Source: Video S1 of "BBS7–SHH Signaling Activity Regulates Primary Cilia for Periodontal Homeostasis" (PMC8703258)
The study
The authors compare human periodontal ligament (PDL, the connective tissue holding a tooth in its socket) from teeth with and without biting contact. In cultured cells they test what the gene BBS7, which encodes a protein of the cilium-related BBSome complex, does by knocking it down with lentiviral shRNA.

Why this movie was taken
It is the control for a wound-healing assay whose other groups are BBS7 knockdown and the ROCK inhibitor Y-27632. Primary human PDL cells were grown to a confluent monolayer and scratched with a 200 µL pipette tip. Green is Turbo GFP, which labels lentivirus-transduced cells; control cells received control shRNA. Single panel, confocal fluorescence at 10x, 37°C, 5% CO2. The paper states 15 min intervals, but the file has about 290 frames, so use the printed clock, which runs from 0 to about 48 h 11 min. Scale bar 500 µm. The group is not labelled in the frames; it is inferred from the file number.

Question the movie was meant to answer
How do control PDL cells behave around a scratch over two days?

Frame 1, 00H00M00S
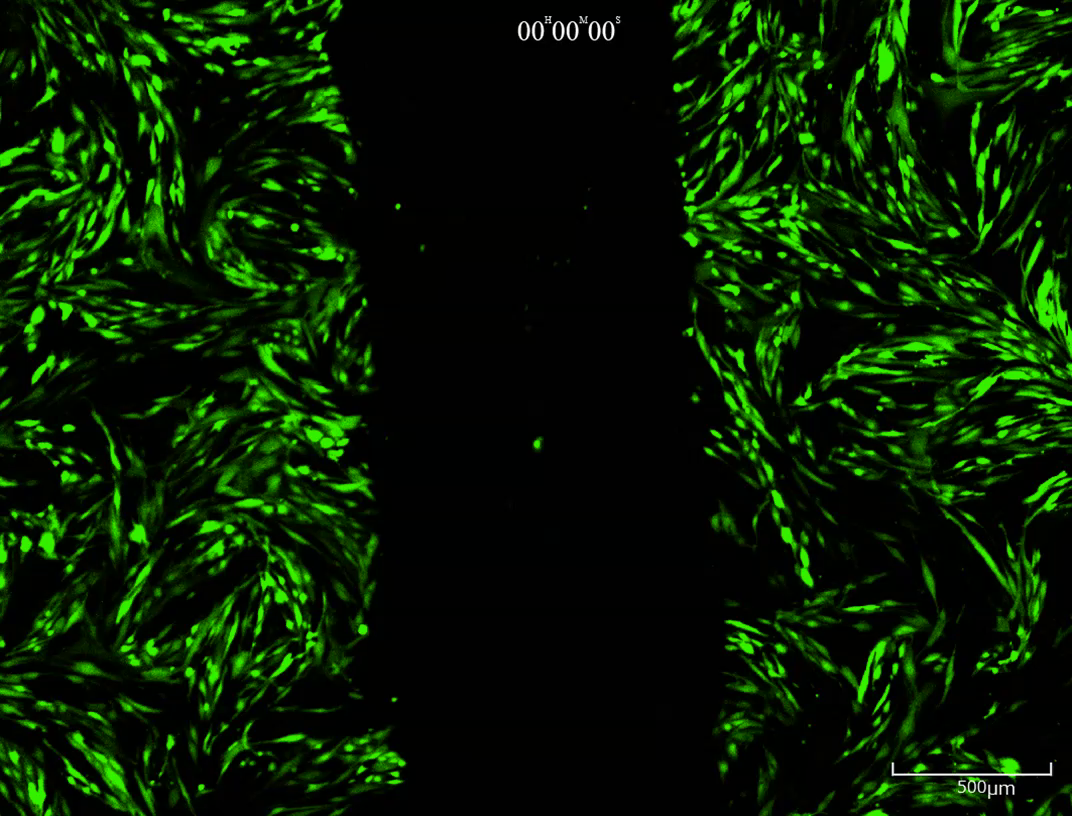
Periodontal ligament fibroblasts normally hold a tooth in its socket by building and remodelling collagen bundles under chewing load, and after injury they migrate in to repopulate the tissue. Here they form a confluent sheet cut by a pipette tip, leaving a cell-free strip about 1 mm wide. The edge cells have lost their neighbours on one side, which in other fibroblast cultures removes contact inhibition and lets Rac-driven protrusion at the front and Rho/ROCK-driven actomyosin contraction at the rear move cells into the space. ROCK can also restrain migration: ROCK inhibition sped scratch closure in PDL stem cells (PMC5661246). This control group gives the baseline against which loss of BBS7, and ROCK inhibition, are judged.

At time zero the sheet has not yet responded: the margins are fairly straight and only a few small bright bodies, probably detached cells or fragments, lie in the gap. Behind the margins the spindle-shaped cells align with their neighbours in streams and swirls, the usual order of crowded fibroblasts. Many edge cells lie along or oblique to the wound, so their orientation still reflects the old monolayer rather than the new free space. Turbo GFP fills transduced cells and reports their shape and position, not BBS7 or ROCK activity; dark patches within the sheet may hold untransduced or dim cells.

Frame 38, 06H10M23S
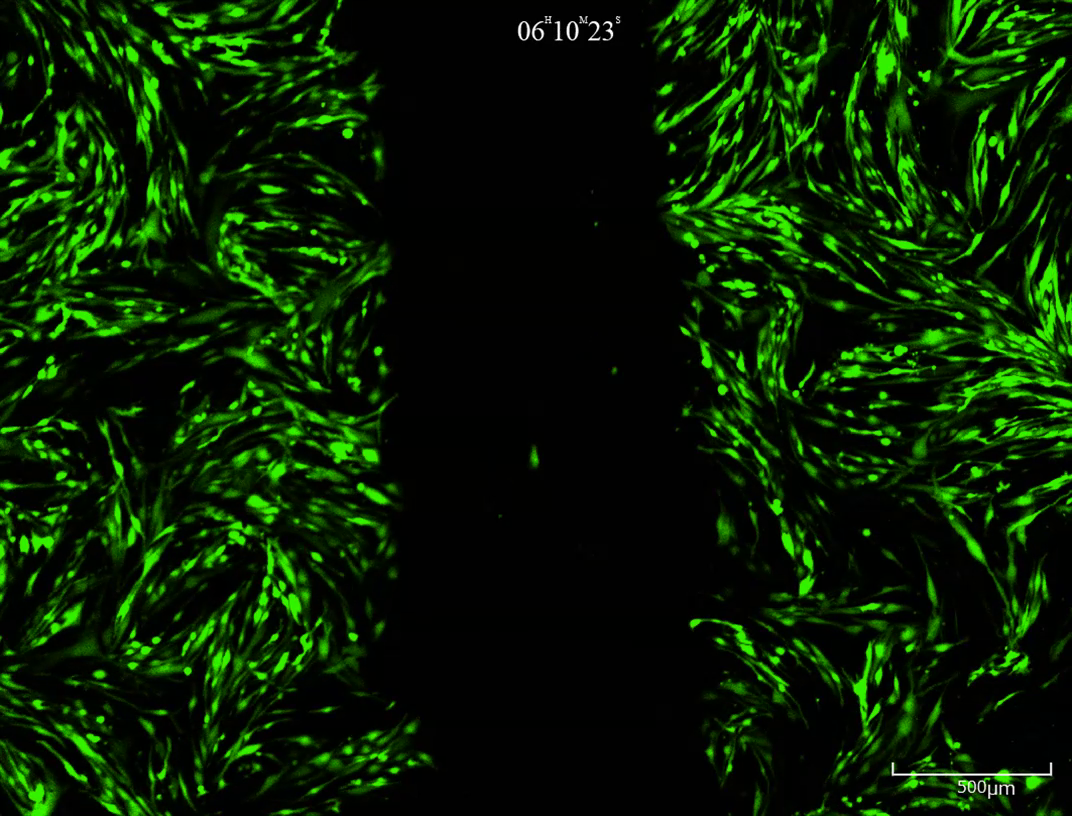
The PDL fibroblasts are now closing the wound from both sides by migrating. The gap has narrowed from roughly 1,060 to 975 µm, about 45 µm per margin in six hours, with no obvious long lag. Division is unlikely to explain movement this early and this directional, so migration is the better reading.

The cells advance mainly as a connected front, with few breaking away. Where a stream already points into the wound, its cells push out as a wedge, one gaining about 70 µm; where cells lie along the edge, the margin stays blunter. The streams and swirls behind remain recognisable, so the old alignment probably channels the first advance, with Rac-driven protrusion and ROCK-dependent contraction underneath, though neither is reported here. The cells in the sheet are no more elongated than at the start, so the early response is mostly at the edge rather than a general stretching of the monolayer.

The main body in the gap has elongated while staying near its place, so it is probably a surviving attached cell rather than debris.

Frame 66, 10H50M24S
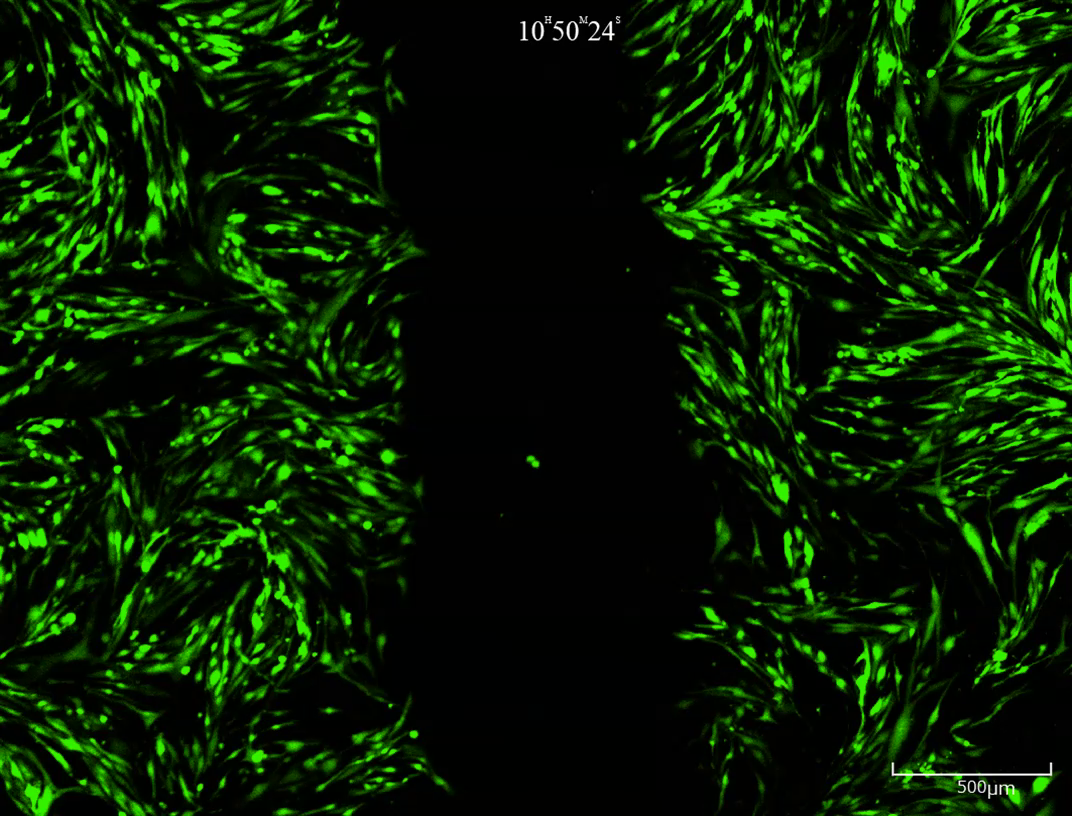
The PDL fibroblasts keep closing the wound from both sides at a steady pace. The gap narrows from about 975 to roughly 900 µm, around 8 µm per hour at each margin, close to the earlier rate. The advance is uneven: where streams point into the wound they lead, the large wedge gaining about 60 µm and the oblique stream next to it about 90 µm, while some edge cells still lie along the margin. Over the first 11 h, stretches whose cells began pointing into the space have moved somewhat farther than the rest, which supports the idea that existing alignment guides early migration, though only loosely. The front stays connected and the streams behind it persist. Continued pulling by leading cells while followers keep contact would explain this, but force is not reported here.

The lone cell in the gap stays elongated until about 8.5 h, rounds up by 9 h 20 min, and becomes two touching round bodies by 10 h 50 min. That sequence fits mitotic rounding and division, supporting the view that it is a living cell; fragmentation during death remains possible unless both bodies respread. Even if it divided, one event does not explain the moving margins.

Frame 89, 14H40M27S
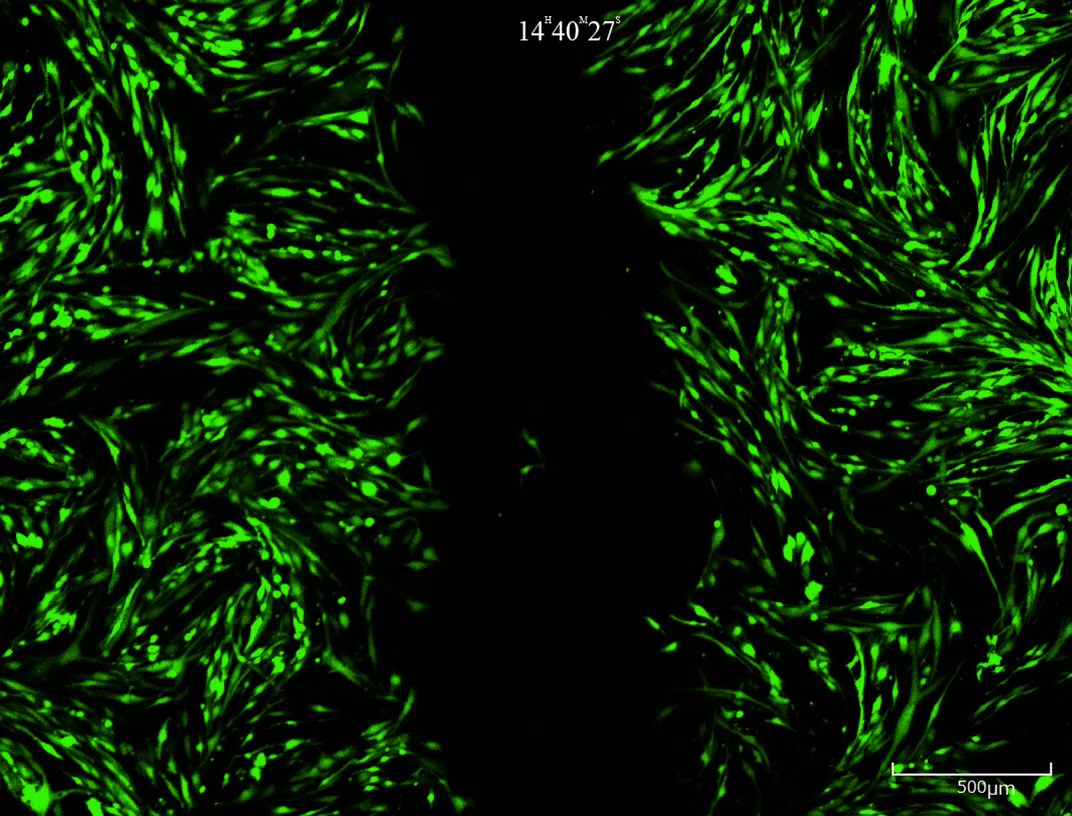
The PDL fibroblasts continue closing the wound from both sides, perhaps slightly faster: the gap narrows from about 900 to 805 µm, roughly 12 µm per hour at each margin. The edges are becoming more fringed as single cells extend tapered tips into the space while their rears stay with the sheet, probably because edge cells are polarising toward the open side.

The prominent wedge gains only about 30 to 40 µm, while neighbouring oblique streams gain 80 µm or more. Pre-existing alignment may therefore still set direction, but does not alone set speed; crowding or tension within a converging stream could hold its tip back.

The two round bodies in the gap separate and respread from about 12 h into thin cells with processes, making division much likelier than death. Their presence shows proliferation can accompany migration. Scattered rounded cells in the sheet may be dividing or dying, but the margins' directed advance still points to migration.

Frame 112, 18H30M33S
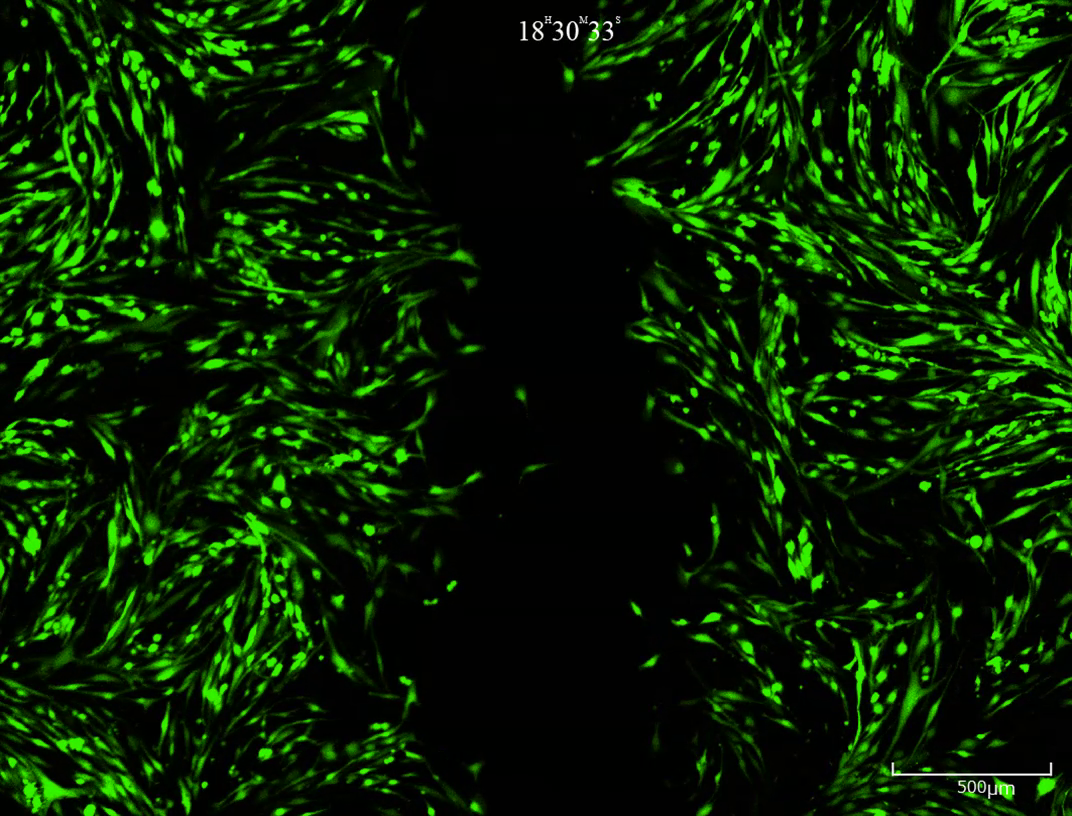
The PDL fibroblasts keep migrating into the wound, narrowing it from about 805 to 745 µm. That is about 8 µm per hour per margin, so the earlier hint of acceleration is not sustained.

The front is becoming less continuous. A few edge cells on the side opposite the large wedge reach well ahead of the rest, some with little visible connection to followers, though dim or untransduced neighbours could bridge them. Cells lying parallel to the wound on the lower part of the wedge-bearing margin have hardly advanced, as expected if alignment guides direction. The large wedge gains only about 60 µm, so leading early does not guarantee a lasting speed advantage.

The probable daughter cells in the gap have moved apart, mainly because one travels about 140 µm along the wound while the other stays near its place. An isolated cell can thus be fast yet not head across the gap; neighbours probably help bias the margin cells' direction by blocking backward movement. On the margin opposite the wedge, two neighbouring front cells round up together at about 18 h, and each shows two touching bodies by 18 h 30 min, so leading cells probably pause to divide as they advance.

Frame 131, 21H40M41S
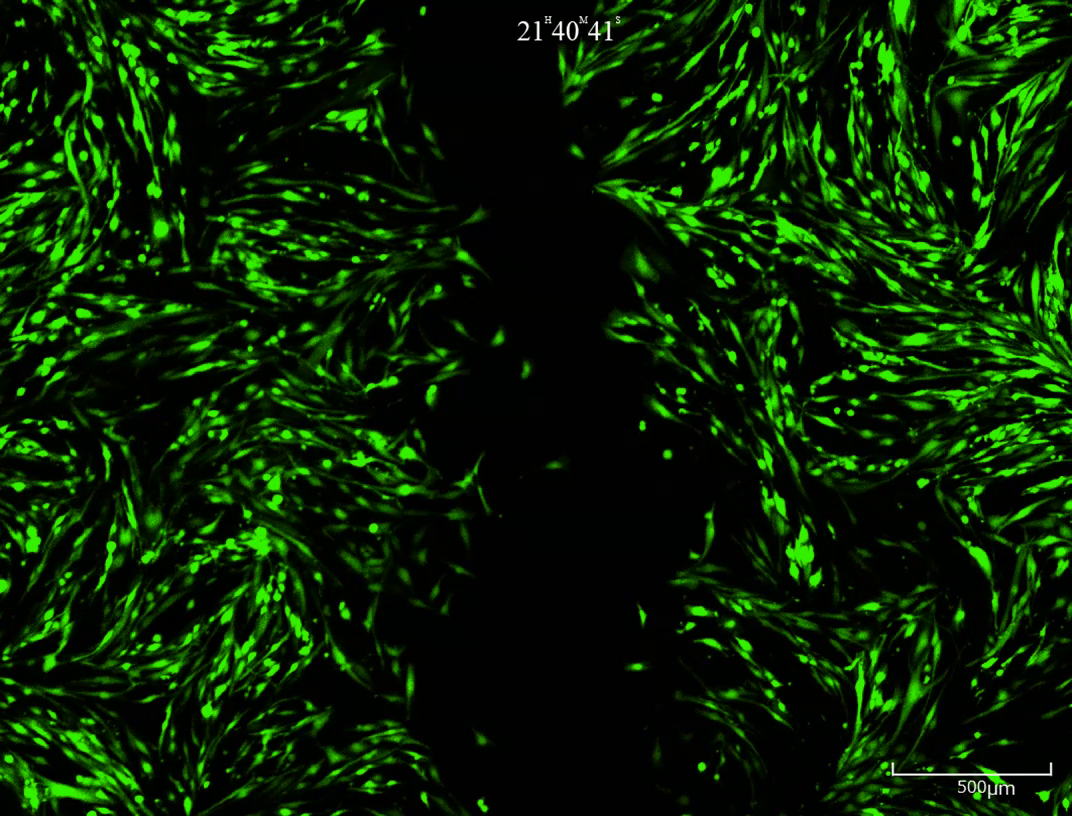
The PDL fibroblasts keep migrating in from both sides at nearly the same average speed: the gap goes from about 745 to 690 µm, roughly 8 µm per hour per margin. With no sign of slowing, the cells are probably limited by their own motility and crowding rather than by space.

Closure is increasingly uneven. Where streams converge on the wound, the large wedge gains another 50 to 60 µm and a cell just above it now sits ahead of its stream with a gap behind. On the opposite margin one cell breaks free and moves well ahead of the average, so followers may restrain the front as well as guide it. Farther along, edge cells lying parallel to the wound have barely advanced. A broad, dim cell beside the wedge also moves in, probably flattening onto the free surface.

Both probable daughter cells in the gap now move, one along the wound and one toward the far margin, so their directions still look unbiased. At the margin facing the wedge, the two rounded pairs open into four spread cells by about 20 h, which confirms two divisions. Two more leading cells there round up and split between about 19 h and 21 h, then respread. Front cells thus stop for an hour or so to divide and then resume crawling, adding cells at the edge itself.

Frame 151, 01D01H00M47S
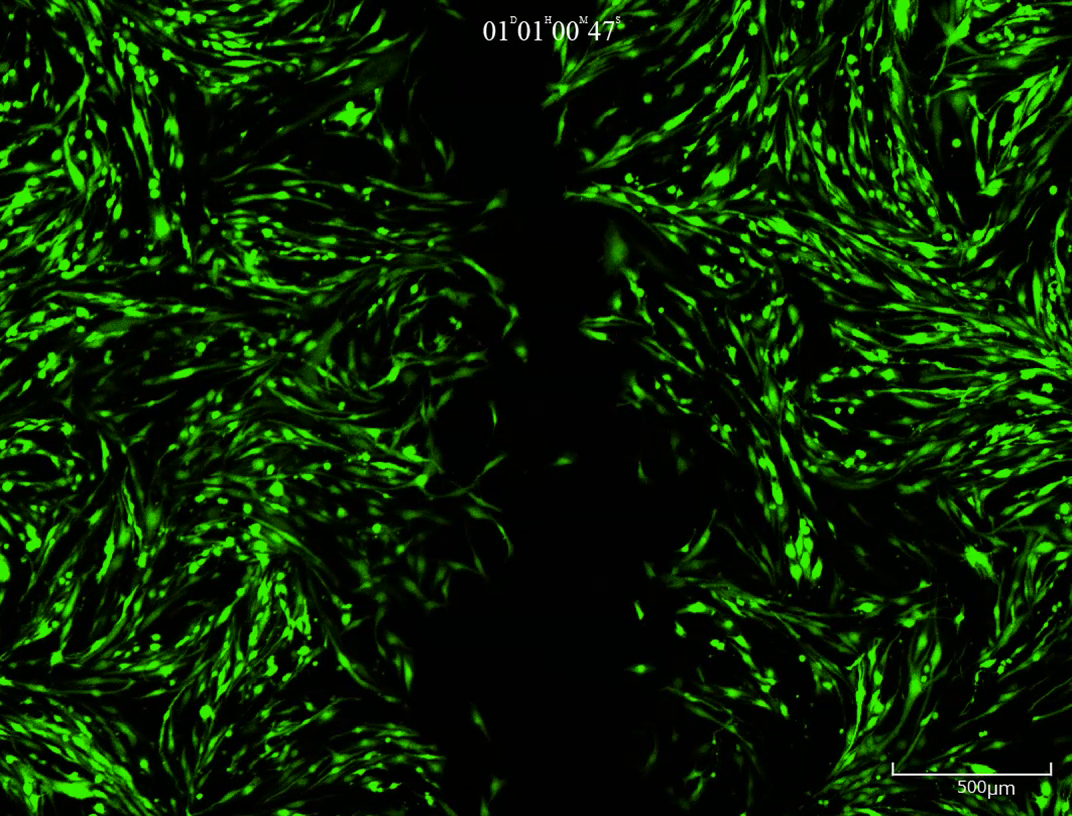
The PDL fibroblasts keep migrating in from both sides, narrowing the average gap from about 690 to 595 µm, roughly 10 to 14 µm per hour per margin. Closure is concentrated where streams point across the wound. The large wedge gains about 95 µm, faster than before, and facing cells advance too, leaving roughly 190 µm between them. Its earlier slowness was therefore not a fixed limit; the narrow tip may now be partly protrusion rather than whole-cell movement. No contact across the wound is visible. Farther along, both margins have barely moved.

Beside the wedge-bearing margin, one elongated cell compacts and splits at about 22 h into two spindle cells that draw apart, and its rounded neighbour becomes two bodies by about 22 h 50 min, which respread into broad, dim cells by about 24 h 30 min. This fits division, the dimming probably reflecting cells thinning as they flatten rather than GFP loss. Proliferation thus adds cells at the edge, while migration moves the front.

One probable daughter cell in the gap hardly moves; the advancing margin is overtaking the other.

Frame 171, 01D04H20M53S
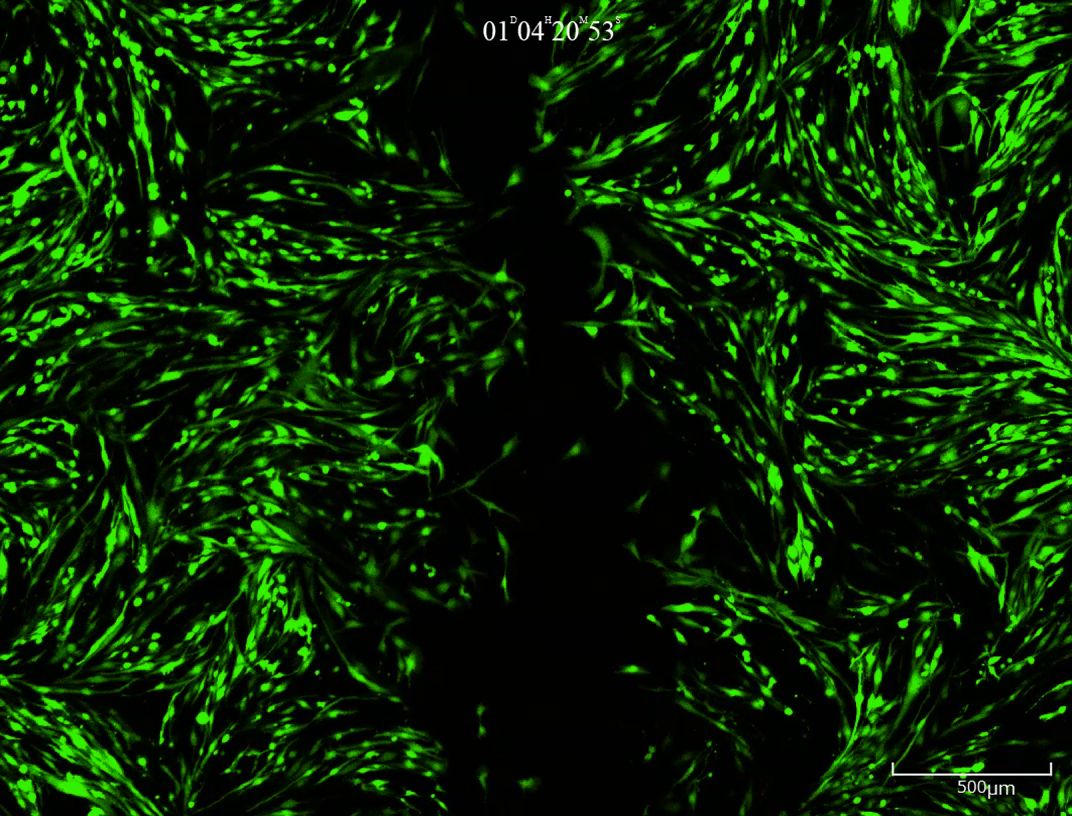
The PDL fibroblasts are still moving into the wound, and the average gap shrinks from about 595 to 525 µm, roughly 7 to 11 µm per hour per margin, so this interval looks slightly slower. The large wedge accounts for part of this: its tip has stalled after its previous surge. That fits a protrusion that extended first and is now waiting for its cell body, or one held back by followers. At about 28 h its leading cell, until then a thin spindle, rounds up into a compact sphere, so the tip cell probably also pauses to divide.

Nearby cells take over the lead. One below the wedge extends a long, thin process about 50 µm across the space, leaving roughly 125 µm to the facing cells, and cells above the wedge move in. From the facing margin a spread cell leaves its neighbours and now stands alone in the gap opposite the wedge. The broad, dim cell beside the wedge contracts into a crescent while shifting inward, probably as it polarises; a thin lamella ahead could be too faint to see.

The lower margins barely move. In the gap there, an elongated cell rounds up by about 27 h, becomes two bodies by about 27 h 50 min, and these separate and begin to spread, very probably a division.

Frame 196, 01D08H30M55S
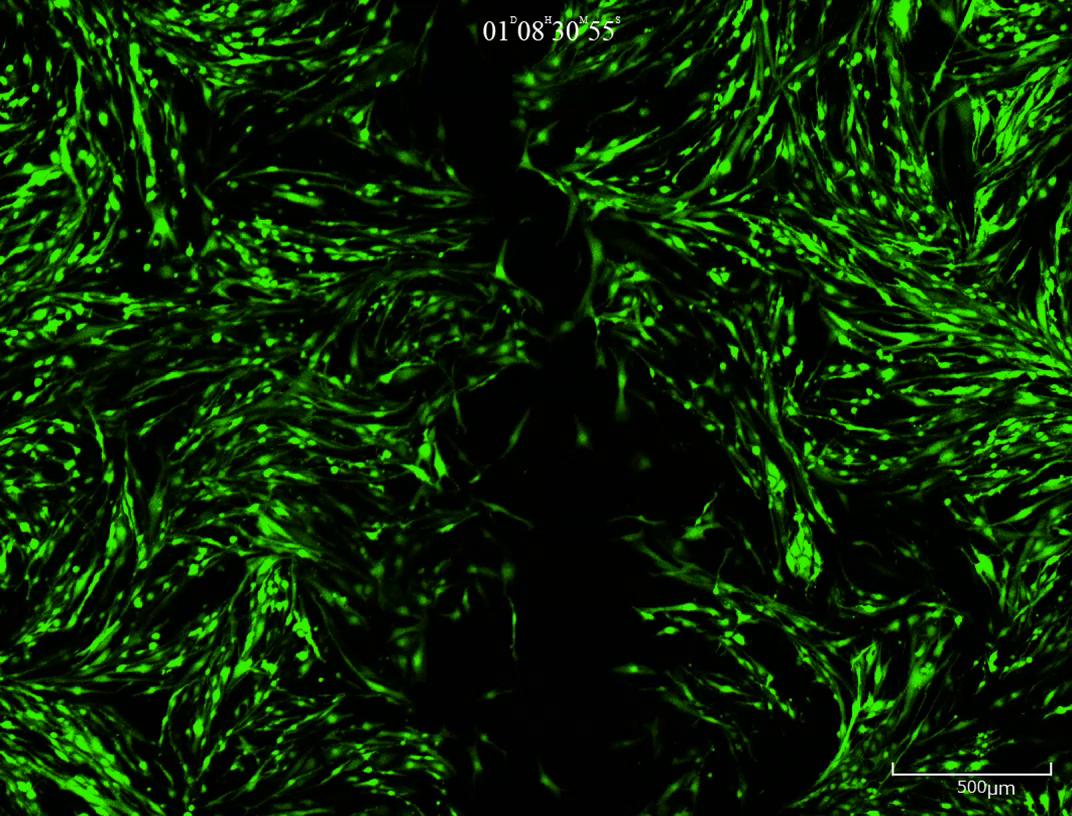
The PDL fibroblasts keep migrating inward, but more slowly on average: the gap falls from about 525 to 485 µm, roughly 5 µm per hour per margin. Below the wedge, the two fronts come within about 50 µm and may be touching through thin processes, so the sheet is probably starting to bridge. GFP cannot show whether the cells have formed adhesions.

The wedge's rounded tip cell becomes two touching lobes at about 28 h 30 min and is a spindle again by about 29 h 20 min, which fits division with the daughters lying close together. The tip then extends a thin process about 90 µm, angled along the wound. It meets the cell that had left the facing margin and drifted toward the wedge, so by about 31 h 30 min a first contact, or near contact, links cells from opposite sides. The broad, dim cell has thinned into an arc some 300 µm long, concave toward the space. My guess that it was polarising inward now looks doubtful; it may instead be held at its two ends and pulled taut. Together with a facing cell, these cells surround most of a remaining pocket of open space.

Lower down, the margins gain little and a few isolated spindle-shaped cells occupy the gap. The two bodies from the earlier rounding have spread into two separate cells with processes, which confirms that division.

